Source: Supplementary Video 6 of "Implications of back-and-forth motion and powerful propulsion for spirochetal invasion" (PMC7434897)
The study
The authors film individual Leptospira cells in liquid and at a liquid-agar border that mimics skin dermis exposed to contaminated water, track their movement, and measure swimming force with optical tweezers. Leptospira has a right-handed spiral body and one periplasmic flagellum at each end, hidden beneath the outer membrane. Each end can take a spiral or a hook shape.

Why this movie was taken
It is a close, slow-motion view of one cell of the saprophyte L. kobayashii, used when discussing how the two ends are coordinated. No mutation or drug is mentioned. Imaging is dark-field, without fluorescence: the cell appears bright on black because it scatters light. There is one panel, with no printed clock or scale bar. Motility recordings in the paper were made at 250 frames per second (4 ms apart), but the interval and playback slowing are not stated for this file. The paper takes the cell length as about 20 µm. Whether this cell is in liquid or at the agar border is not stated.

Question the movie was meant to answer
How does the cell move along its long axis over time, does its direction change, and what do its two ends do meanwhile?

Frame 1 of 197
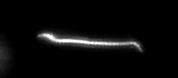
This single *Leptospira kobayashii* cell is a swimming machine with its motors inside: a tightly coiled protoplasmic cylinder, wrapped by an outer membrane, with one short flagellum anchored near each end and confined to the periplasm. From other work on *Leptospira*, each motor turns its flagellum against the cylinder, bending that end into a spiral or a hook that gyrates, while the coiled body counter-rotates and screws through the medium. A spiral end usually leads and a hook trails. Swapping these shapes reverses the cell, and matching shapes at both ends tend to make it rotate without net travel. The movie can therefore test whether the two motors, up to 20 µm apart, switch together.

At this moment the cell has a nearly straight middle and two bent ends, as expected if the flagella deform only the ends. One end carries a double, S-like bend, possibly a spiral seen from the side; the other turns away in a single bend of the kind a hook would give. The ends thus look unlike, which would suit directional swimming, but a flat projection of a gyrating end can mislead, and one frame cannot show rotation or travel. The fine body coil is not resolved here. I'll call them the S-bent end and the single-bend end.

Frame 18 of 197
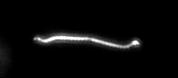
Both ends are probably being gyrated by their flagellar motors while the cell makes only slight headway. The single-bend end swings to one side of the body axis, across to the other, back, and across again, roughly one turn in 12 frames. It sometimes shrinks to a compact bright tip, as expected when a bent end turns toward the viewer. This fits a rotating hook better than repeated shape switching. The S-bent end turns much faster: its outline inverts and recovers about every three frames, and its bends shift from the tip toward the body, so this is probably a rotating spiral and not a change of shape.

Both tips creep toward the S-bent side by a few percent of body length at most, consistent with a spiral end leading, though changing projection could contribute.

The middle is less rigid than I suggested: it flexes around a point near midcell, bowing one way and then the other. Forces from the two ends probably load this point; a division site could make it more flexible, but that is a guess. Fine beading along the body now hints at the protoplasmic coil.

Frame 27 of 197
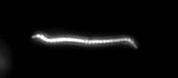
The cell's two motors appear to be turning their ends at different rates while it still creeps toward the S-bent end, by about 2% of its length. That end recovers nearly the same outline about every four frames, with its bends shifting from the tip toward the body between closely spaced views. This supports a rotating spiral over a change of shape, although so few views per turn can mislead about direction and rate.

The single-bend end is slower: its bend slides out toward the tip, the tip dims as it probably leaves focus, and a new, opposite bend follows. A rigid, flat hook should keep its bend in place, so my rotating-hook reading needs softening: this end is probably also twisted in three dimensions, or is changing shape. Bends moving rearward at both ends would suit the slow drift.

The flexing point recurs at midcell. The body may be more flexible there, or the sideways loads from the two ends may simply be greatest midway between them. I see no reversal.

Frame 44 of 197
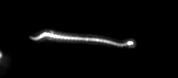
The two motors keep gyrating their ends out of step, and the cell goes on creeping toward the S-bent end: both tips advance by about 2% of body length, with no reversal.

The single-bend end appears to complete one turn in roughly 14 frames. It points to one side, contracts to a compact bright tip, extends to the other side, then returns through the first pose to the compact tip. This repeat favours steady rotation of a three-dimensional hook over a switch of shape.

The S-bent end works three to four times faster. It inverts its outline within about two frames, as expected of half a turn in a four-frame cycle. It looks different at the two moments when its partner shows the same compact tip, so the ends are not phase-locked.

The midbody bows strongly at one compact-tip moment but is straighter at the other, probably because the bending load depends on both ends.

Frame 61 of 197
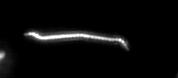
The cell is now swimming more decisively toward the S-bent end. Both tips advance by about 6% of body length, more than twice the previous gain, spread over most of the interval. A neighbouring out-of-focus object shifts the opposite way, so bulk flow is unlikely to be carrying the cell.

The leading end alternates between two mirror-like outlines, as expected of a spiral seen from opposite sides, but its cycle has lengthened from about four frames to seven or eight. The trailing end swings to one side, across, through a compact bright tip and back again, a turn in about 9-10 frames, so it has sped up. The extra travel therefore did not need a faster leading spiral; better conversion of rotation into travel, or the faster trailing end, could supply it.

The trailing end briefly shows a double bend, so it is not a flat, rigid hook. The body still kinks near midcell. With neither rearward travel nor a lasting change of end shape, I see no sign that either motor has reversed.

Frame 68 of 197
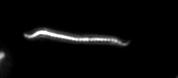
Both motors keep turning, but the cell's advance has paused: each tip ends within about 1% of body length of where it began, so rotation is being lost almost entirely to slip.

At the leading end, bends form near the tip and run toward the body, and much the same outline returns after four to five frames. These closely spaced views support steady rotation of a spiral, faster again than the seven- to eight-frame cycle during the preceding burst of travel.

The trailing end swings through a compact bright tip to the opposite side. Its bend then slides outward to the tip as an opposite bend forms behind it, suggesting a cycle of perhaps 8-9 frames. This travelling double bend weakens the simple-hook reading; a three-dimensional, partly spiral end is likelier.

Bends run away from the leading tip at both ends, so opposing thrust is not an obvious cause of the pause. The midbody's bow flips, probably under the ends' changing sideways loads. I see no reversal.

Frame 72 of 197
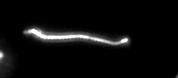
Both motors keep turning without clearly carrying the cell forward. The leading tip stays within about 1% of body length, and the trailing tip's slight outward shift is probably its bend seen from another angle.

At the leading end, one bend runs smoothly from near the tip toward the body while an opposite bend grows behind the tip. This nearly mirrors the outline in four frames, a little over half a turn, so a full turn now takes about 6-7 frames and the end has slowed from its four- to five-frame cycle. The trailing end also inverts: one bend slides off the tip, which becomes compact and bright as an opposite bend arrives, supporting a cycle near eight frames. The two rates are therefore briefly close.

The midbody's bow flips too. The end motors may be bending it, but a half-roll of the whole curved cell could also contribute. Bends still travel the same way at both ends, so I see no reversal.

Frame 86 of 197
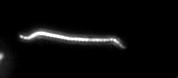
The cell has resumed its advance toward the leading S-bent end. When both ends return to almost the same pose ten frames apart, both tips lie about 2% of body length farther forward. The out-of-focus neighbour does not move along with it, so the cell's own thrust is the likely cause.

The leading end sends a bend from near the tip toward the body, and a new one forms behind it. Its cycle is now about eleven frames, so it has slowed further. The trailing end passes from a compact tip through an extended, outward-sliding bend to a sharp bend on the opposite side, repeating every 7-10 frames.

The midbody bows and straightens at a similar pace. Similar rates throughout could mean two independently driven ends running nearly in step, or a whole-cell roll adding to both. They are not strictly locked: the trailing end's sharp bend recurs while the leading end shows opposite outlines. I see no reversal.

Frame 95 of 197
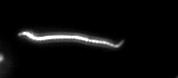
The leading S-bent end has sped up again and is turning nearly twice as fast as the trailing end, while the cell advances by only about 1-2% of its length. Bends start near the leading tip and move toward the body, and three successive poses each recur six frames later, strong support for steady spiral gyration with roughly a six-frame cycle.

The trailing end swings from one side, through a compact bright tip, to the opposite side in about seven frames. By the end of the interval that new bend has already slid out to a short, upturned tip. This is most of a turn, so a full turn takes about eleven frames. The ends' rates have therefore separated, and a single whole-cell roll cannot explain both.

The midbody's bow reverses along with the trailing end, even while the leading end repeats the same pose. Slow body roll, or bending by the trailing end, could cause this. Fast spiral turning with little travel points to heavy slip; I see no reversal.

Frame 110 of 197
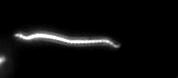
The cell keeps screwing toward its S-bent end, its leading motor now turning about three times as fast as the trailing one. When both ends return to nearly the same pose twelve frames apart, both tips lie about 2% of body length farther forward, so this gain is not a projection effect.

At the leading end, bends pass from near the tip toward the body, and matching or opposite outlines fit a cycle of about four frames. The trailing bend slides off the tip through a compact bright pose, an opposite bend forms behind it, and the cycle closes in roughly twelve frames. The leading end has thus sped up from its six-frame cycle while the trailing end has hardly changed, so the two motors set their rates separately; a change in an ion supply shared by both would not explain this simply.

The midbody's bow flips with the final trailing-end swing, so that slow end, or slow body roll, probably sets it. I see no reversal.

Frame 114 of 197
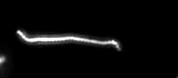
The cell's rapid end gyration abruptly slows, most clearly at the leading S-bent end. Over the first two frames its bend moves slightly bodyward and the tip swings to one side. It then holds nearly the same single, hook-like bend for three frames, although the four-frame cycle from my last note predicted a full turn; that rate either no longer applies or was misread from sparse views.

The trailing end also decelerates. Its bend slides outward quickly, then only creeps and sharpens, with a shallow opposite bend behind it. The midbody's bow flips early and then changes little, consistent with the ends' rotation driving its bending.

A slowing motor, perhaps about to reverse, could let the leading spiral relax toward a hook; a brief load or a misleading projection could look similar. The leading tip draws back about 2% of body length and the trailing tip moves outward by 1% at most. Advance has therefore stopped, but this is too small to call a reversal.

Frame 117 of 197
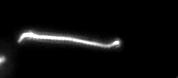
The leading S-bent end has probably switched: its motor now seems to turn the other way, while the trailing end carries on as before. Until now bends ran from the leading tip toward the body. Here the existing bend slides outward, the tip shrinks to a faint stub, and an opposite bend arrives behind it and moves outward too, leaving the tip pointing to the other side. The slowdown I described was therefore probably the pause around this switch.

The trailing bend also slides off its tip through a compact bright pose, ending on the opposite side, so that end has sped up again. Bends now run outward at both ends, which should set their thrusts against each other, and neither tip moves more than about 1% of body length. This fits the non-travelling rotation known from matched ends, here perhaps two hooks. The midcell kink flattens as the ends swing.

The two motors thus appear not to have switched together, though one half-cycle is thin evidence, and the cell has not reversed its travel.

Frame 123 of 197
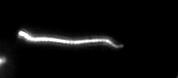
The leading S-bent end keeps turning in its reversed sense, so its switch now looks real and sustained: one motor has changed direction while its partner has not yet clearly done so. Over three successive views a bend at that end moves from the body toward the tip, shrinking the old bend to a faint stub, and the opposite bend then does the same. Two poses each recur five frames later, giving a cycle of about five frames.

The single-bend end is slower, taking most of the interval for roughly half a turn as its bend slides off the dimming tip and an opposite one forms behind it.

Outward-running bends at both ends should push inward against each other. Fittingly, the S-bent tip sits in the same place when its poses recur, and the other tip shifts outward by 1-2% of body length only in the last step, perhaps as its bend unfolds. The fine coil bands along the body, which drifted away from the S-bent end during travel, now waver without a steady direction, as if the ends' torques on the body nearly cancelled. The cell therefore rotates its ends without travelling. The S-bent end's double bend makes my "two hooks" suggestion too simple.

The midbody's bow flips with the slower end's swing, not the five-frame cycle, again implicating the slow end or body roll.

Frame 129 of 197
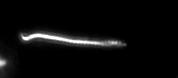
The cell has reversed: the single-bend end has become a fast spiral and now leads, while the S-bent end trails. Within one or two frames the single-bend end's sharp bend gives way to a slender, dim, beaded double bend, as expected when its motor switches rotation. Its outline then inverts at nearly every frame, a cycle of about two frames. So near the sampling limit, these views cannot give its direction by themselves.

Both tips advance toward this new leading end by roughly 2-3% of body length, undoing part of the earlier travel. The out-of-focus neighbour shifts the same way by less than half as much. The body's fine coil bands now drift steadily toward the S-bent end, opposite to their drift during earlier travel, so the body's roll has probably reversed as well.

The S-bent end keeps the sense it took at its own switch: its bend slides outward, the tip dims and an opposite bend forms behind it. About half a turn takes most of the interval, so it has slowed from its five-frame cycle. The midbody arches early, then straightens.

The two motors have thus switched one after the other, the S-bent end about ten frames before its partner.

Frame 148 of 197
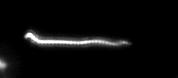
The single-bend end, now the leading spiral, seems to be pulling the cell along almost on its own, because the trailing S-bent end has nearly stopped gyrating. Both tips advance steadily toward the spiral by about 4-5% of body length, confirming that travel has reversed, while the out-of-focus neighbour stays almost where it was.

The leading end inverts at nearly every frame, fitting a cycle of a little over two frames, the fastest gyration so far. Its bends seem to shift from the tip toward the body, though this close to the sampling limit its direction rests mainly on the travel.

The S-bent end's bend slides outward slowly, flips to the other side about midway and compacts into a hook, which then barely changes while its tip is still carried along. This end now matches the trailing hook expected of directional swimming, with its motor turning slowly or held back by load.

The trailing half of the body is now straight, while small undulations from the leading end reach midcell and invert with that end's cycle. My view that the slow end sets the midbody's bow therefore does not hold throughout.

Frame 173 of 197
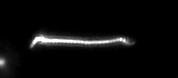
The trailing S-bent end has slowed rather than stopped, while the spiral at the single-bend end still draws the cell along. Both tips advance toward the spiral by about 4% of body length, although the leading tip gains almost nothing over the last eight frames. The out-of-focus neighbour drifts the other way, so the cell's own thrust must be responsible.

The trailing hook keeps to one side for about thirteen frames as its bend shortens toward the tip. It then flips to the other side within a few frames, and the new bend also slides outward and sharpens. Mirror-like poses twelve frames apart suggest roughly 24 frames per turn in its usual sense, so "nearly stopped" was too strong, at least by the end of the interval.

The leading end alternates between a double bend and a compact, beaded stub, with bends passing from tip toward body in a cycle that lengthens from a little over two frames to about three. It is therefore slowing, but shows no sign of switching.

The midcell kink returns with the trailing flip, again suggesting that the slow end's load, or body roll, bends the middle. The cell keeps its new direction.

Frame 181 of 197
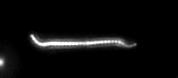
The spiral at the leading single-bend end is still turning fast and has not switched, but the cell's travel has almost paused. In consecutive views its bends shift from near the tip toward the body, and two successive poses each recur four frames later, giving roughly a four-frame cycle, slower than the two- to three-frame cycle with which it set off.

The trailing S-bent end has sped up but keeps its sense. Its old hook slides off the tip, leaving a compact bright end with a faint stub, while an opposite bend forms behind it and the tip extends to the other side. That is about half a turn in eight or nine frames, or some 16-18 per turn rather than 24, so the leading end is turning about four times as fast.

About two spiral turns advance the leading tip by only 1-2% of body length, and the trailing tip's excursion outward and back is mostly its bend rotating, so slip is heavy.

The midbody arches each time the leading end repeats one pose, but its bow also differs as the trailing end swings; both ends probably load it. I see no second reversal.

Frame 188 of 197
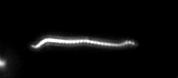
The spiral at the leading single-bend end keeps its sense, but the cell gains almost nothing from it. Three successive poses at that end each recur five frames later, and its bends shift from near the tip toward the body, so the spiral now turns slightly slower than the four-frame cycle in my last note. Between matching poses the leading tip gains well under 1% of body length. The out-of-focus neighbour shifts the same way by at least as much, so even this gain could be drift rather than thrust.

The trailing S-bent end also keeps its sense. Its bend slides outward and shrinks to a short upturned tip as an opposite bend forms behind it and then barely moves. That is not quite half a turn in seven frames, so the leading end still turns about three times as fast.

The midbody's bow inverts with the leading cycle, even while the trailing bend hardly changes. The spiral's sideways load therefore reaches midcell, while the trailing bend probably alters how deep the bow is. I see no second reversal.

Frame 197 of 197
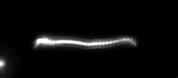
The leading single-bend end has probably switched as the movie ends. At first its bends still move from near the tip toward the body, and both tips advance by about 3% of body length. Its end then contracts to a compact bright tip, holds nearly the same pose for two frames and extends as a single hook. That bend next slides off the tip and an opposite one follows, so bends now run outward, and the leading tip draws back by about 3%. The pause, the hook and the outward bends repeat what the S-bent end did just before the first reversal.

The trailing S-bent end keeps its outward-running sense but speeds up, swinging to one side and back within about five frames, as it did during the earlier stall. Near the end both tips bend to the same side, then both to the other, and the midbody's arch becomes a dip.

Travel has stopped, and the body's coil bands, which had drifted steadily rearward, now scarcely progress, as expected if the two ends again oppose each other. The record ends before the S-bent end switches, if it is going to. Overall, the cell crept about 21% of its length toward the S-bent end, then reversed and recovered about 16% the other way.

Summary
Two motors anchored near the ends of this cell turn periplasmic flagella that bend and gyrate the ends, while the coiled body between them screws through the medium. Call the end that began S-bent A and the single-bend end B. From frame 1 to 110 the cell crept toward A by about 21% of its length, unevenly: fastest around frames 44-61, nearly pausing at 61-72. A gyrated as a leading spiral, usually in 3-7 frames per turn, and B as a trailing bend in about 9-14. Around frames 112-116 A slowed, held a hook shape and switched, so that bends ran outward at both ends and travel stalled until about frame 122. At 123-124 B turned into a fast spiral of about two frames per turn, and the cell moved off toward B with A trailing as a slow hook. It recovered about 16% of its length by the end, stopping roughly 5% short of its start. From about frame 193 B itself probably switched and travel stopped again.

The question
The movie answers this well. The cell's midpoint moves toward A until frame 110, stays nearly still from about 114 to 122, then moves toward B. The out-of-focus neighbour does not follow these movements, so drift cannot explain them. Direction changes once. The ends exchange roles: A goes from leading spiral to trailing hook, and B from trailing bend to leading spiral. A switched first, B about ten frames later, with no clear travel between. The body's fine coil bands drifted away from A during the first run, lost a steady direction in the stall, and drifted away from B afterwards, suggesting that the body's roll reversed too; fast rotation sampled this coarsely leaves its true rate uncertain. In the last five frames B shows the same pause, hook and outward bends as A had. A second switch is therefore probable, but no second reversal of travel is seen.

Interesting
1. Fast gyration passed from A to B when travel reversed, and the new spiral then slowed from about two to five or six frames per turn while A quickened. Other work links clockwise gyration to the spiral and counterclockwise to the hook [PMC8837006]. Gyration rate may thus depend on end shape or rotation sense rather than on which motor is stronger. Confidence is moderate, from one cell. Tracking both ends through many reversals, at a higher frame rate, would test it.

2. In both episodes the leading spiral switched first, and in the completed one its partner followed about ten frames later, some 40 ms if these frames are 4 ms apart. A published estimate puts diffusion of a chemotaxis signal along a 20 µm cell at about 20 s [PMC8837006], so a signal diffusing from one end to the other looks too slow. Mechanical load passed along the body, a signal reaching both ends from elsewhere, or independent switching remain possible. Confidence is moderate for the order, low for the cause. Delay distributions could be compared across cell lengths, in chemotaxis-signalling mutants, and with one end held by optical tweezers.

3. The body repeatedly kinked near midcell, at a point that moved with the cell. A more flexible site, such as a future division site, could explain it, but so could sideways loads that peak midway between two gyrating ends; nothing here marks a division site. Confidence is moderate for the kink, low for its cause. Membrane or divisome labelling, combined with bending measurements in newborn and predivisional cells, would test this.

